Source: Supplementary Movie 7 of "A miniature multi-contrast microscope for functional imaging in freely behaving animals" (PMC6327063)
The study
The authors build a small, head-mountable microscope for rodents that combines fluorescence, intrinsic optical signal and laser speckle imaging, and test it in several experiments on brain activity, blood flow and brain tumors.

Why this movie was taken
It tests a 3D-printed single-lens adapter that raises the microscope's resolution from 5 to about 0.5 µm. A microvessel plexus is filmed in the ear of a female athymic nude mouse under isoflurane anesthesia, the ear lying in a transparent holder. Dextran-FITC (70 kDa), a fluorescent tracer, was injected into the tail vein; it labels the fluid in the vessels (bright), and red blood cells are not labelled and look dark against it. Single grayscale panel, blue-light excitation, contrast normalized. Images were acquired with 100 ms exposure at about 8 frames per second; whether the movie file keeps every acquired frame is not stated. No clock or scale bar is visible in the frames checked.

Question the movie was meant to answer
What can be seen of the blood and its movement inside individual small vessels at this magnification?

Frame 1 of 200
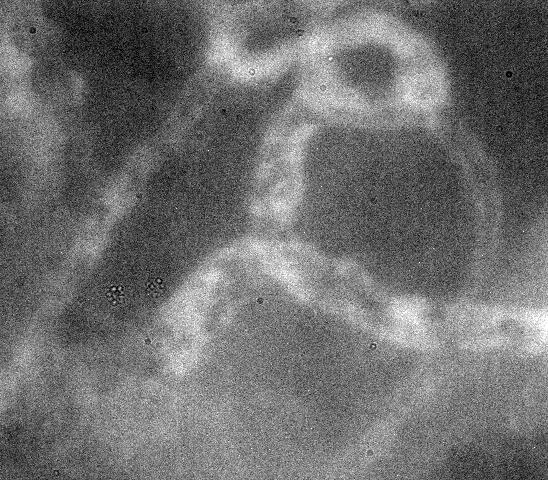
This is a plexus of small vessels in the skin of the mouse ear, where branching, looping tubes of endothelium carry blood through the tissue. Plasma holds the 70 kDa dextran-FITC, a molecule large enough to be mostly retained by healthy endothelium over short times, while intact red cells exclude it. Bright lumen therefore reports plasma, and dark patches inside it report places where red cells displace plasma. Mouse red cells are about 6 µm across and deformable; in other microvascular beds they run in single file through the narrowest capillaries and side by side in wider vessels, dividing unevenly at branches. The movie will test whether this traffic can be followed vessel by vessel.

At this moment the plexus is perfused with tracer: plasma fills a closed vascular ring, the branch below it and the junction that branch joins, and the tissue islands between stay darker. Lumens are mottled, and a dark gap interrupts the vessel beyond the junction, probably red cells, singly or in groups. The diffuse glow low in the field probably comes from vessels out of focus, though some leakage cannot be excluded. The speckled clusters outside the vessels are probably optical debris, not blood cells. Flow direction and speed cannot be read from one frame.

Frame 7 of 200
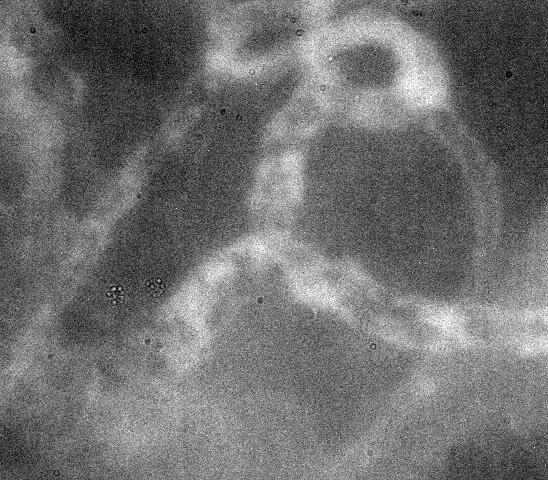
Blood is flowing slowly from the ring through the branch to the junction, then on along the wider vessel beyond. There, a plasma-rich stretch of lumen, bounded by darker, probably red-cell-rich zones, slides steadily downstream by a little less than one vessel diameter over the six frame intervals (about 0.75 s if every acquired frame was kept). A second plasma patch nearer the junction shifts the same way. In the branch, a darker zone enters from the ring and follows a plasma segment toward the junction. The endothelial outlines stay put, so the blood is moving rather than the tissue.

The other limb's plasma patches also seem to creep toward the junction. If so, two streams merge there, as expected on the venular side, though this is tentative. The plasma patches keep their identity, so red cells and plasma travel in alternating domains. Flow this slow may reflect low pressure, anesthesia or the ear mount; the movie cannot separate them.

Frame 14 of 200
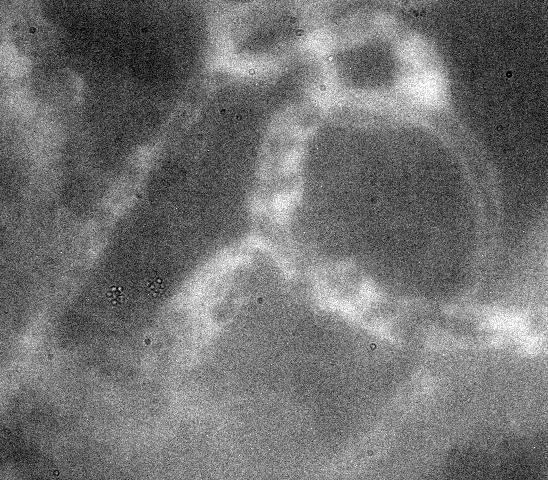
Blood keeps moving from the ring through the branch and away past the junction. The leading plasma-rich stretch in the outflow vessel has advanced about one vessel diameter since frame 7, and the patch behind it slightly less, while plasma in the branch has covered about one of the branch's own, smaller diameters and so moves somewhat more slowly. Because the outflow vessel is both wider and faster than the branch, it carries more than the branch alone seems to supply. This strengthens the case that the other limb, whose contents creep toward the junction, also feeds it. A thin plasma streak now runs from that limb along the same-side wall of the outflow, as expected if the streams slide side by side with little mixing.

Dark bands now cut the branch's plasma into short segments, probably red cells in small groups, though single cells cannot be resolved. The ring's outer arc has dimmed as red-cell-rich blood probably replaced plasma there, so hematocrit probably varies from moment to moment.

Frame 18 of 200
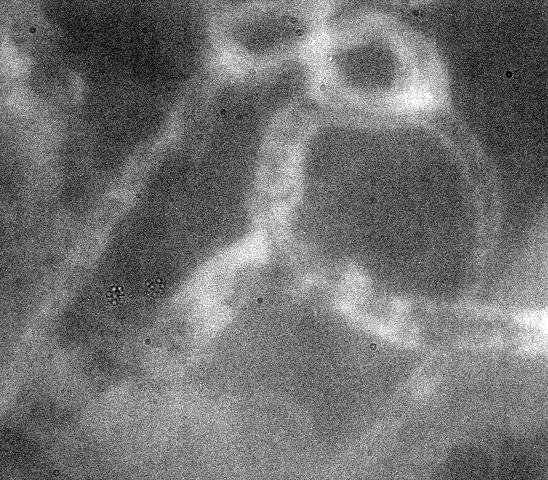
The other limb is now clearly delivering blood to the junction, which confirms the second inflow suspected earlier. Its plasma-rich segment advances, widens across the lumen and reaches the junction with a blunt front, while a dark, probably red-cell-rich notch behind it moves the same way. Blood from the two limbs therefore converges into one outflow, consistent with a venular confluence.

The thin plasma streak did not persist. Its tip separated as a small patch and drifted downstream, leaving a darker gap that is probably occupied by red cells from either inflow. The side-by-side layering in the last note was therefore transient. Outflow plasma advances by about half a diameter, close to its previous pace, and the leading stretch is leaving view. The branch's plasma creeps more slowly, and its banding weakens, probably as its red cells rearrange.

In the ring, plasma brightens the upper arc again as the brightest patch shifts toward the lower limb, supporting fluctuating local hematocrit.

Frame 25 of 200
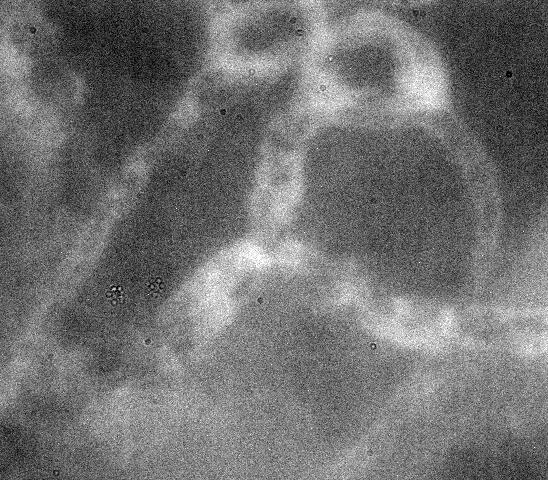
The ear plexus keeps draining into the outflow vessel, but the other limb's push runs out during this interval. The limb's bright plasma first crosses the mouth of the branch and turns into the outflow, while the branch's lower end darkens, probably as red cells collect there. The limb's whole column, notch included, then nearly stops, having moved only about a tenth of its diameter, so the plasma it has parked at the junction makes its supply look larger than it is. Two plasma patches ahead of it keep their order and advance almost one diameter. Branch plasma meanwhile speeds up and covers about one branch diameter, carrying a dark core rimmed by plasma, probably a red cell or small group.

In the ring, a plasma patch travels along the lower limb toward the branch entrance, and another then brightens the outer corner, so the ring passes on plasma and red cells in alternating packets. The long, thin vessel beside the branch seems to carry plasma patches toward the upper loops, making it a likely feeder.

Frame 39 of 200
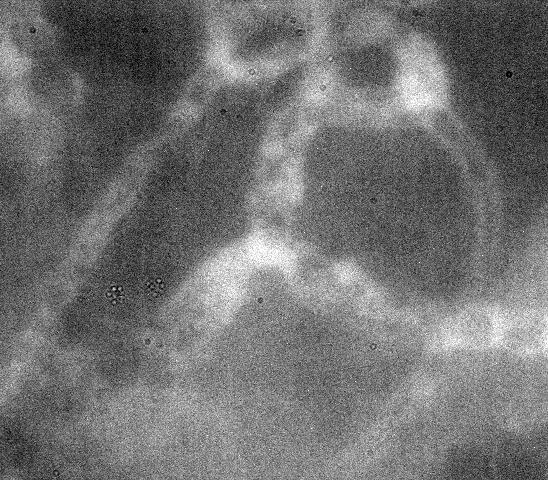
The branch and the other limb take turns feeding the junction, and the limb's flow itself swings to and fro. The limb's contents first back away from the junction by about a tenth of a diameter while branch blood speeds up and its plasma reconnects with the confluence, so red cells near its mouth had not blocked it. The limb then surges forward by about a third of a diameter, its plasma spreads across the junction, and the branch slows to less than half its earlier speed as its mouth darkens. Outflow follows the limb: it slows sharply during the retreat and more than doubles its pace during the surge, so its plasma advances about one and a half diameters in all. Because the branch speeds up when the outflow slows, the swings probably arise from pressure changes on the limb's side rather than from the branch's supply.

Slanted dark bands, probably red cells or small groups, travel down the branch before its plasma breaks into clumps. Plasma now fills the limb's notch, as expected of travelling red cells. The ring's upper arc brightens, then dims, continuing its fluctuations in plasma content.

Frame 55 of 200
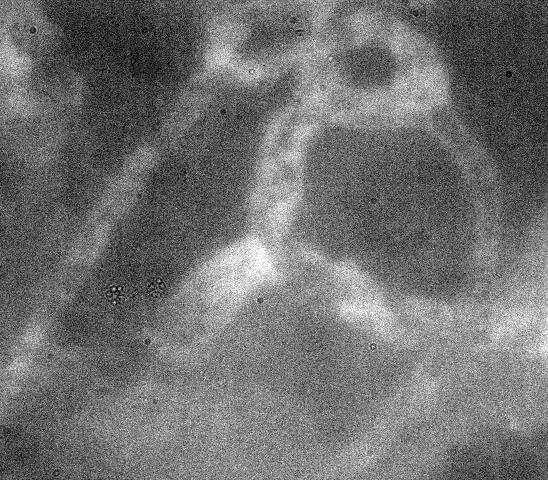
The branch and the other limb again alternate at the confluence, and another swing of the limb shows how. The limb first pushes a tongue of plasma into the outflow along its near wall while the branch mouth stays dark. The limb's column then backs away by roughly a tenth of a diameter as branch flow speeds up, and a dark zone crosses the junction and cuts off the tongue's front as a separate slug. Red cells waiting at the branch mouth probably filled the space, though red cells from the limb cannot be excluded. A plasma clump from the branch follows and stretches into a thin streak along the opposite wall, as expected when slow, laminar streams enter side by side. By the end the streak thins and the limb surges forward again.

Outflow follows these swings, slowing while the limb retreats and then accelerating to about the fastest pace so far as the limb returns, and the older plasma stretch largely leaves view. In the ring, a plasma packet sweeps the lower limb toward the branch, then fades, so the branch's patchy supply probably begins upstream.

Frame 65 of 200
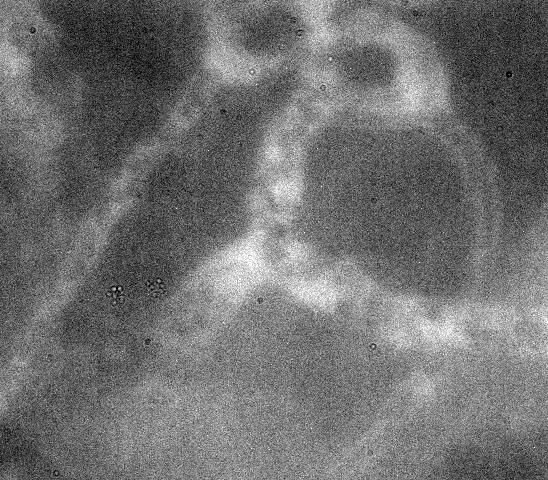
The other limb surges, slackens and surges again, with the branch filling in between, so the two inflows share one confluence in shifting proportions. The branch never stops, but the limb briefly stands still and slips back slightly midway. The limb first pushes its plasma front past the branch mouth and along the near wall as a tongue. As it slackens, the branch delivers a plasma clump beside it, and a darker, probably red-cell-containing seam partly separates the two by the end.

Ahead of the tongue, the older slug draws its trailing streak away from the junction and moves slightly over one vessel diameter downstream. Outflow is fastest while the limb surges and slowest while the limb slackens, even though branch flow speeds up at that moment. The limb, more than the branch, therefore sets the outflow's pace. Branch plasma advances over one branch diameter, mostly during the slack, breaking around small dark cores that are probably red cells or small groups.

In the ring, plasma leaves the lower limb dimmer while the outer corner stays bright, so another plasma-poor packet is probably heading for the branch.

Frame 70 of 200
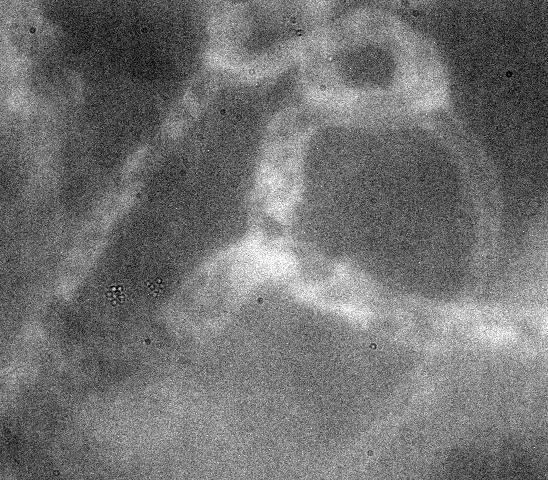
The other limb surges again and takes the larger visible share at the confluence while the branch slows. The limb's column moves more than a quarter of a diameter toward the junction in five frames. Its blunt plasma front spreads across the branch mouth, while a slanted dark band, probably a red cell or small group, reaches the mouth ahead of the branch's plasma clump. That clump advances by only about half a branch diameter.

Plasma the branch released earlier moves along the opposite wall and ends beside the limb's tongue, with the darker seam still partly dividing them. This persistence fits slow laminar flow. The older slug travels close to one diameter in these five frame intervals, so outflow speeds up even as the branch slows, again following the limb.

In the ring, plasma refills the lower limb as the branch's upper bend dims, consistent with a plasma-poor packet entering ahead of it.

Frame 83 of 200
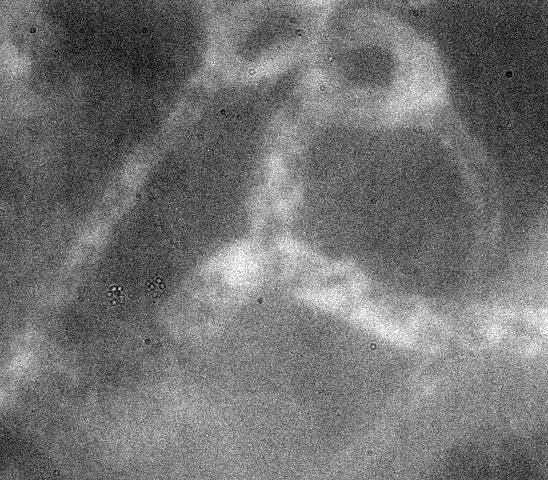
The balance at the confluence shifts to the branch as the other limb's forward drive gives out. The older slug leaves view, and the limb's plasma tongue advances behind it, briefly wrapping a round dark core near the opposite wall, probably a red cell or small group. The limb's column then stops and slips back by about a tenth to a fifth of a diameter, while branch blood speeds up markedly and outflow slows. The tongue's tip lags late on, although a patch farther downstream still advances by more than half a diameter.

At the junction, the branch's waiting dark band passes and its plasma follows. The limb's brightest plasma shifts back from the mouth, leaving a darker seam between the streams. Features deeper in the limb shift with it, so this is brief backflow rather than only red cells overlying the front.

Upstream, plasma from the ring's lower limb refills the branch's upper bend and stretches down it, showing that the plasma-poor packet was temporary. Another plasma packet travels through the neighbouring upper loop from the thin vessel's end toward the ring, supporting that vessel's role as a feeder.

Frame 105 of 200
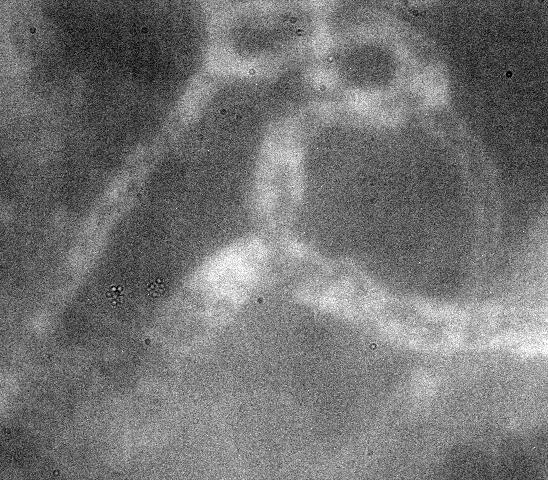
The other limb reverses: after one last weak push toward the junction, its contents move steadily away from about frame 90. The whole column shifts together, by about a third of a diameter by the end, which argues against cells at another depth merely masking its front. The branch now runs nearly twice as fast as early in the movie. Its plasma passes a dark notch at the mouth as a thin thread and joins the limb's plasma pool, which spreads across the junction; a second clump follows behind a dark band, probably red cells squeezing through. The pool then withdraws into the limb. A round dark core about a quarter of the limb's width, possibly a single red cell, appears inside it, drifts slowly with it and fades, so no lasting plug formed.

Outflow keeps moving, by more than two diameters, but begins to slow late on. A faster branch, slower outflow and reversing limb would all follow if pressure fell at the limb's far end, whereas a rise in branch pressure should have speeded the outflow. In the thin vessel, a plasma patch trailed by a darker gap climbs to the upper loops, which firmly supports its role as a feeder.

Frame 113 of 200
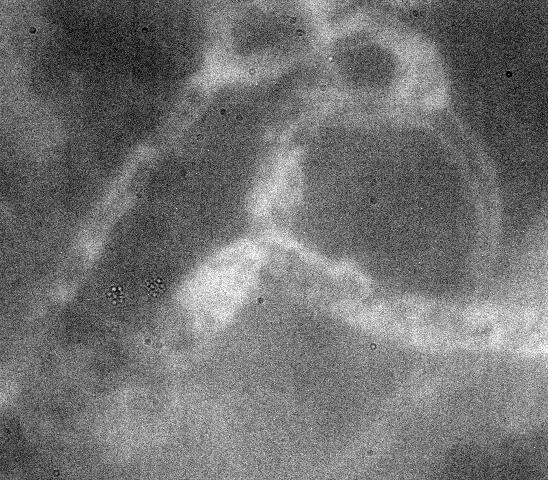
The branch now supplies the new plasma reaching the junction, and its supply can be traced back to the ring. A plasma packet leaves the ring's outer corner, runs along the lower limb and splits: part rounds the bend and descends the branch, while part climbs the ring's inner arm toward the upper loops, so the ring divides its blood here. A narrower, dimmer stretch follows down the branch, so the next load is probably richer in red cells. At the branch mouth, a dark core, probably a red cell or small group, lingers for a few frames. Once it clears, branch plasma connects to the outflow as a thin streak along the opposite wall.

The other limb keeps flowing backward: its plasma broadens and its whole column moves about a quarter of a diameter away from the junction. The outflow darkens beside the limb's front, probably with red cells, and its older plasma advances by less than one diameter as it slows. The branch is at its fastest so far, which fits blood being drawn toward the limb.

The ring's outer corner refills broadly, and in the feeder another plasma segment climbs behind a dim gap, so plasma keeps arriving in packets.

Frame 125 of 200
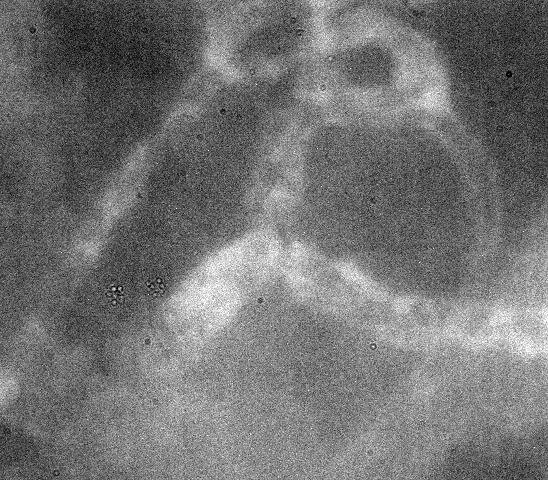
The other limb's backward flow weakens nearly to a standstill, while the branch continues to feed the confluence. The branch's plasma packet descends to the mouth, joins the limb's standing plasma and bridges into the outflow, so the spread of bright plasma across the mouth looks like a forward push by the limb although its contents never advance toward the junction. Behind the packet comes dimmer, mottled blood with small dark cores, probably red cells singly or in small groups, the red-cell-richer load predicted last time.

By the end, a narrow dark gap cuts through the plasma just below the mouth. A dark notch sat in the branch's lower end shortly before, so red cells from the branch probably entered there, though single cells still cannot be resolved. The plasma streak along the outflow's branch-side wall advances about one diameter, so outflow stays a little slower than before.

Upstream, a plasma packet climbs the thin curved vessel on the ring's far side and reaches the ring's outer corner, which reveals a second feeder. Plasma in the lower limb then reaches the branch's upper bend, probably forming its next plasma-rich load. The upper connecting loop brightens and then breaks into patches, consistent with packeted delivery from the first feeder.

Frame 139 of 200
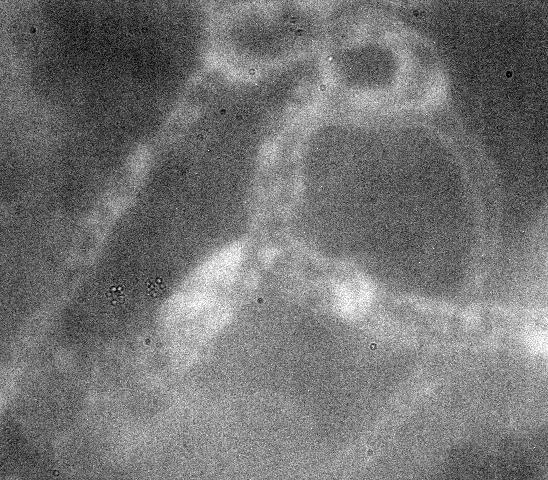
The branch's red-cell-richer load now enters the confluence and probably separates the bridging plasma as a new slug. The narrow gap seen last time did not complete this cut: plasma first bridged it again. The bridge then thinned as a branch clump reached the mouth, and dim, mottled blood filled the junction. Because the limb's contents have stood still or moved backward since before the bridge formed, much of the slug's plasma probably came from the branch's previous packet rather than from the limb. The limb's bright front ends up set back from the junction, with a sharp, slanted edge. Its column stands still at first and then moves backward again by about a quarter of a diameter, so backflow and incoming branch blood both contribute.

The detached plasma gathers into a compact slug but advances only about one diameter over the interval, so outflow stays slow and uninterrupted.

Upstream, plasma leaves the ring's outer corner, rounds the bend and enters the upper branch, supporting the predicted next load. It runs mainly along the branch's walls around a darker centre, probably red cells travelling in the core, as in other small vessels.

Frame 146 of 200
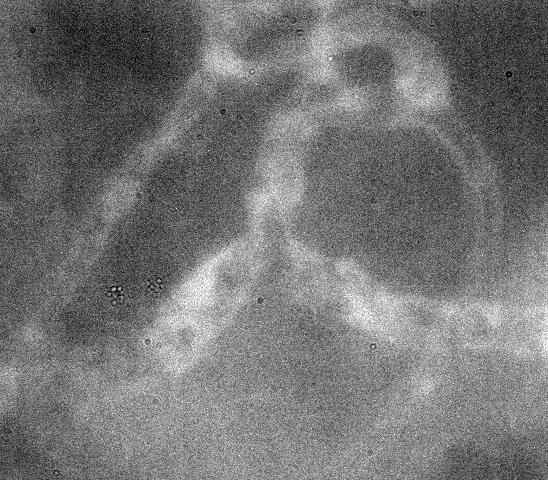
Backflow in the other limb strengthens, and blood from the branch now follows it in as well as entering the outflow. The limb's column moves about 0.4 of a diameter away from the junction in seven frames, its fastest retreat so far, and its plasma narrows along the outer wall. Dimmer, mottled blood replaces it, carrying a dark core, probably a red cell or small group, and a second core appears deeper in the limb. Meanwhile the branch's plasma load descends more than one branch diameter, while the outflow slug stretches but advances less than half a diameter, at about half the outflow's pace early in the movie. Blood diverted into the limb explains this mismatch.

The load's dark core closes as plasma fills the lower branch, so its red cells have moved or rearranged. A dark gap lies ahead at the mouth, with plasma along both walls.

In the ring, the lower limb breaks into a plasma clump and gaps while the outer corner refills, so the branch's next supply will probably be patchy.

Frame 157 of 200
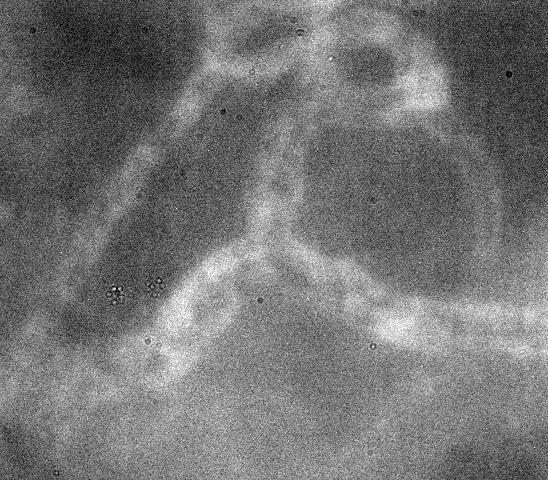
The branch now sends blood both into the outflow and backward into the other limb, and discrete dark cores make the limb's reversal plain. Two dark cores in the limb, probably red cells or small groups, move away from the junction; the nearer covers more than half a vessel diameter. Cells merely overlying retreating plasma are less likely to show this ordered motion. The earlier venular confluence reading therefore describes only the opening part of the movie: for now the junction divides flow. The pressure driving the switch cannot be seen.

The dark gap at the branch mouth moves into the junction as a core and then disperses. Plasma behind it reaches both downstream vessels, forming an arch along their upper walls. The outflow slug still advances by less than one diameter and is slowing.

Upstream, the predicted patchy supply arrives. The ring's lower limb dims as a small clump rounds the bend, and the branch becomes mottled around dark cores, probably red cells. Plasma segments keep climbing the feeder.

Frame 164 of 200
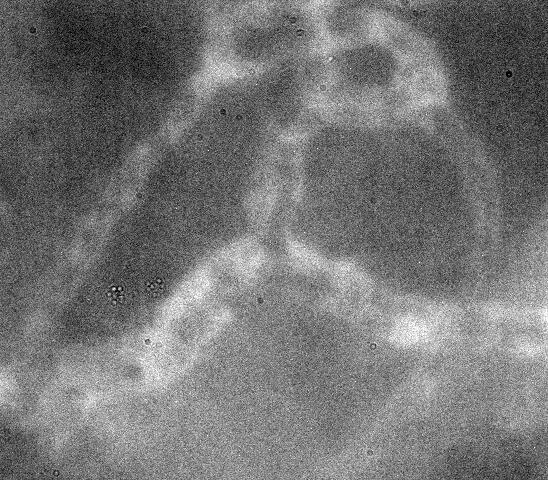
The branch keeps feeding both the outflow and the reversed limb, so the junction still divides flow. Plasma from the lower branch enters it and collects as a blunt clump at the limb's start and a tapered streak along the outflow's upper wall. A dark core, probably a red cell or small group, then reaches the branch mouth and draws out into a narrow band between the two plasma streams. It may be straddling the dividing point, and its next path is not yet visible.

In the limb, both dark cores move another third to half a vessel diameter away from the junction, keeping their order, so the reversal is sustained. The outflow slug advances only about a quarter of a diameter, fitting diversion of branch blood into the limb.

Upstream, plasma leaves the ring's outer corner, crosses the lower limb and rounds the bend into the upper branch, covering well over one diameter. This refills the supply after the patchy load. Feeder plasma also reaches the upper loops, while the connecting loop dims ahead of it.

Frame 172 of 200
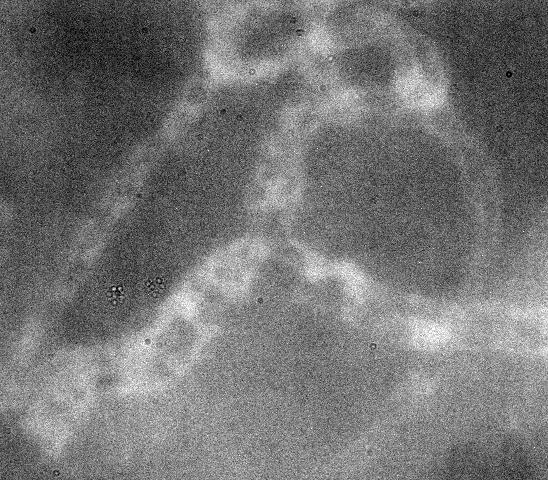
The junction still divides flow, and the dark core that straddled it has probably lodged at the dividing point. Instead of clearly joining either stream, it drops from the branch mouth toward the wall facing the branch and leaves a dark notch between the two plasma streams. Flow is slowest at such a split, and in other microvascular networks red cells can linger there, but single cells are still unresolved.

In the reversed limb, both older cores creep on by roughly a quarter to half a diameter and mottled plasma spreads behind them. The outflow slug gains about a third of a diameter, while the plasma streak behind it leaves the mouth and bunches downstream. Both exits therefore stay slow.

The branch's next plasma band descends about one diameter around a dark core that then fills in. Upstream, the ring's lower limb dims and a new plasma clump enters it, separated by a gap from the bright outer corner. The connecting loop refills from the feeder, so packeted supply continues.

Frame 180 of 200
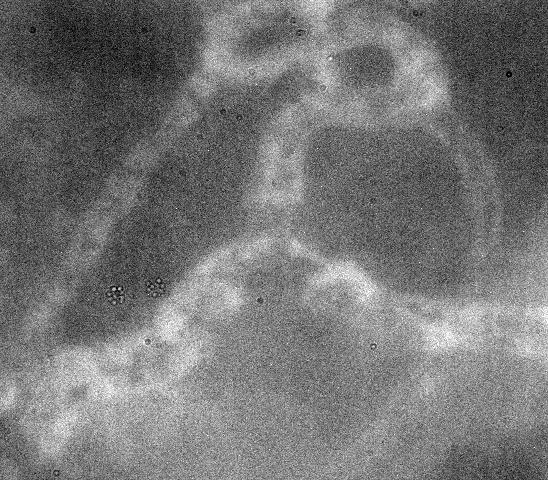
The junction still divides flow, and the branch's plasma now threads around the dark zone at the dividing point. The plasma band predicted to descend reaches the mouth and joins both exits, entering the limb most visibly, and forms a thin arch along the walls nearest the branch. Beneath it, the dark core has broadened instead of clearing, which supports lodging at the slow split. More red cells have probably collected there, though cells at other depths cannot be excluded.

In the reversed limb, a plasma clump and the older dark cores move roughly a third to half a diameter farther from the junction. The outflow slug gains about a third of a diameter, so both exits stay slow and the reversal persists.

Upstream, plasma moves faster: it leaves the ring's outer corner, spreads through the lower limb within a few frames and enters the upper branch. By the end, a dim gap, probably richer in red cells, separates the branch's next plasma segment from the mouth. The feeder's plasma still climbs.

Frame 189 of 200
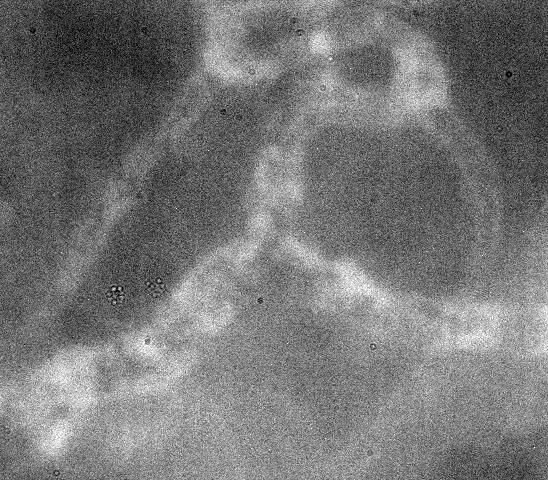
The branch keeps feeding both exits, but its newest plasma now goes mainly into the reversed limb. Plasma crosses the dim gap at the branch mouth within about five frames, so that gap was only a passing load. It then hugs the limb-side wall as a narrow stream, while a slanted dark band, probably red cells, separates it from the outflow's streak. The dark zone at the divide persists, still fitting lingering red cells, although it is nearly as dark as the tissue and its edge is uncertain.

In the limb, plasma clumps and the farther dark core move about 0.4 to half a diameter away from the junction. The nearer core stretches along the vessel as it advances, probably through red-cell deformation or separation of a group. The outflow slug's brightest part shifts by up to half a diameter as the slug changes shape, but the plasma patches behind it advance only about a quarter, so outflow has probably not sped up.

Upstream, plasma again spills from the ring's outer corner into the lower limb, while the branch's bend dims, so a red-cell-richer load probably follows.

